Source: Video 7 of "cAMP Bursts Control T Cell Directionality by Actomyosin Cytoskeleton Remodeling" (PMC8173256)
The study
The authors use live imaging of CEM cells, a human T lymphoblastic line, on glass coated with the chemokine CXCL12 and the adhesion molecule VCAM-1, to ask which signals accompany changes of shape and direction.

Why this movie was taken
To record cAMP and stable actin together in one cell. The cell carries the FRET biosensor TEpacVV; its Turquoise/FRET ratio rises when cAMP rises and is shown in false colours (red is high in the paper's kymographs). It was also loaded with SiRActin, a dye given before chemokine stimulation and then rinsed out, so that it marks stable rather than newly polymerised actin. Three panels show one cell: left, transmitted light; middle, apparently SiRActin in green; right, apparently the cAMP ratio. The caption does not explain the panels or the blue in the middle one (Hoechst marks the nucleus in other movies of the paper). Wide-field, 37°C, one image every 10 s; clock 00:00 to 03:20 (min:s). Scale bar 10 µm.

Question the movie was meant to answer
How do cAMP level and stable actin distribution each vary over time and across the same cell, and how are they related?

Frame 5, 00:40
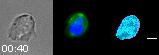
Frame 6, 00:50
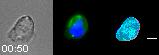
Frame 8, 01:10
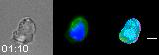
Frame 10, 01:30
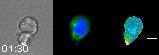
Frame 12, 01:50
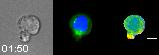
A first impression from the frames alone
CAMP rises in a front before that front becomes the rear, and well before stable actin gathers there. Seen: the TEpacVV ratio edges up in the lobe by frame 7 and clearly by frame 8, while the front is still broad and SiRActin is faint there. The lobe collapses in frames 9-10. SiRActin gathers strongly at its neck only in frames 11-12. Known: cAMP can alter adhesion and contractility through PKA and Epac. Inference: a local cAMP rise may mark or trigger conversion of front to rear, rather than maintain an existing front or rear. Retraction begins at almost the same time as the rise, so a response to retraction is equally open at 10 s sampling.

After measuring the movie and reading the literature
CAMP rises in a front as it collapses
In this one crawling T cell the messenger cAMP rises in part of the front as that front starts to collapse and stable actin gathers there 10 to 40 seconds later, which is the paper's own main claim and is plotted for this very cell.

A T cell that crawls must sometimes give up its front. Here one cell advances to the bottom left, its front shrinks to a knob, and stable actin fills the knob. The reader proposed that cAMP rises in the front before it becomes the rear and well before stable actin arrives.

What could not be settled comes first. No control with a cAMP-insensitive sensor, no faster sampling and no PKA or Epac block is available. In this movie the visible order even runs slightly the other way: the lobe brightens in transmitted light at frame 7, one frame before the ratio stands out at frame 8. Frame 7 shows no ratio rise by any of five measures. An earlier local excess, in frames 1-3, was followed by about a minute of advance rather than collapse.

The core is nevertheless seen, in one of one event. The ratio rises locally at the lower-left front in frame 8 and later spreads through the cell. Stable actin begins to rise there in frame 9 and dominates by frame 12. Its onset therefore lags by about 10 s and its strong gathering by 30-40 s.

Movie 6, one cell with five cycles, gives mixed support. Roundness follows the mean ratio by about 50 s. The extending end reaches 20% of its rise before greatest length in four of five cycles, with one tie; but it reaches half in only one of five, and the pre-peak rise does not exceed shifted controls (p = 0.19). An earlier five-of-five count of mine was built into the method and is withdrawn. Movie 5 gave no usable delay. No other movie opened carries both signals.

The paper already makes the claim, with more events. The text describes this movie as local cAMP followed by stable actin. Figure 5A plots this cell, and Figure 5B gives 40.5 s over 39 events in 21 cells. Figures 3 and 4 show the front origin and the lead over rounding; Figure 2 shows the actin and myosin shift. Uncaging raises retraction above vehicle, though cAMP itself was not measured there; movies 8 and 9 agree by eye. The Discussion also raises the reverse cause, stretching.

The plot starts earlier than the movie colours, probably because the colour scale hides small rises; that is inference. The observation is real but misdated by a frame, its mechanism is untested here, and its main claim is the source paper's own.

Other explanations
(1) Deformation or early retraction raises cAMP, alone or in a loop with it: about 20%. FOR: frame-7 brightening precedes the visible rise; Movie 6 half-rise before peak length in only 1 of 5; the Discussion proposes membrane stretching as driver of the bursts. AGAINST: uncaging favours retraction (paper); Movie 6 20%-rise leads in 4 of 5.
(2) Ratio artefact from edge thickness, background or channel mismatch: about 5%. FOR: edge-coloured pixels and no insensitive-sensor control found. AGAINST (inference): thickness largely cancels in a ratio; the rise also reaches the interior and then decays, and similar bursts recur in Movie 6.
(3) The false-colour floor hides an earlier rise: about 60%, concerning onset time only and compatible with the main explanation. FOR: Fig. 5A rises from step 1, matched by eye to frame 4, whereas colours show nothing in frames 4-7. Raw ratios are not available to test it.

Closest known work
PMC8173256 (source; opened): same cell, same sequence and same interpretation, with 39 events and uncaging. Differs only in an onset plotted earlier than the movie colours show. Nothing of the main claim is left as new. It was the only paper opened. Liu et al. 2010 (neutrophil back, uropod retraction) and McKenzie et al. 2020 (leading-edge PKA) are known to me only through its text. PMC6953054 (EPAC1/PDE1C in smooth-muscle protrusions) and PMC3197526 (PKA in ovarian cancer migration) were seen only as search openings, not opened.

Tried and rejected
My first Movie 6 onset (ratio minimum before peak length, 5 of 5) is withdrawn: the search window forced the minimum before the peak, and cycle 1 is cut off at frame 1. Its replacement, threshold crossing tracked back from the maximum, gave 4 of 5 at 20%, 3 of 5 at 33%, 1 of 5 at 50%; the shift test gave p = 0.19. Front 15%, eight sectors, hottest patch, scanlines and low-lobe percentile all failed to show a rise at frame 7. Transmitted area peaks depend on threshold. Movie 5 lag peaks at the edge of the lag range (r about 0.50), so no delay is claimed. Movie 6 frames 3 and 7 are badly segmented and were interpolated. A cAMP-insensitive control and finer sampling do not exist in these files.

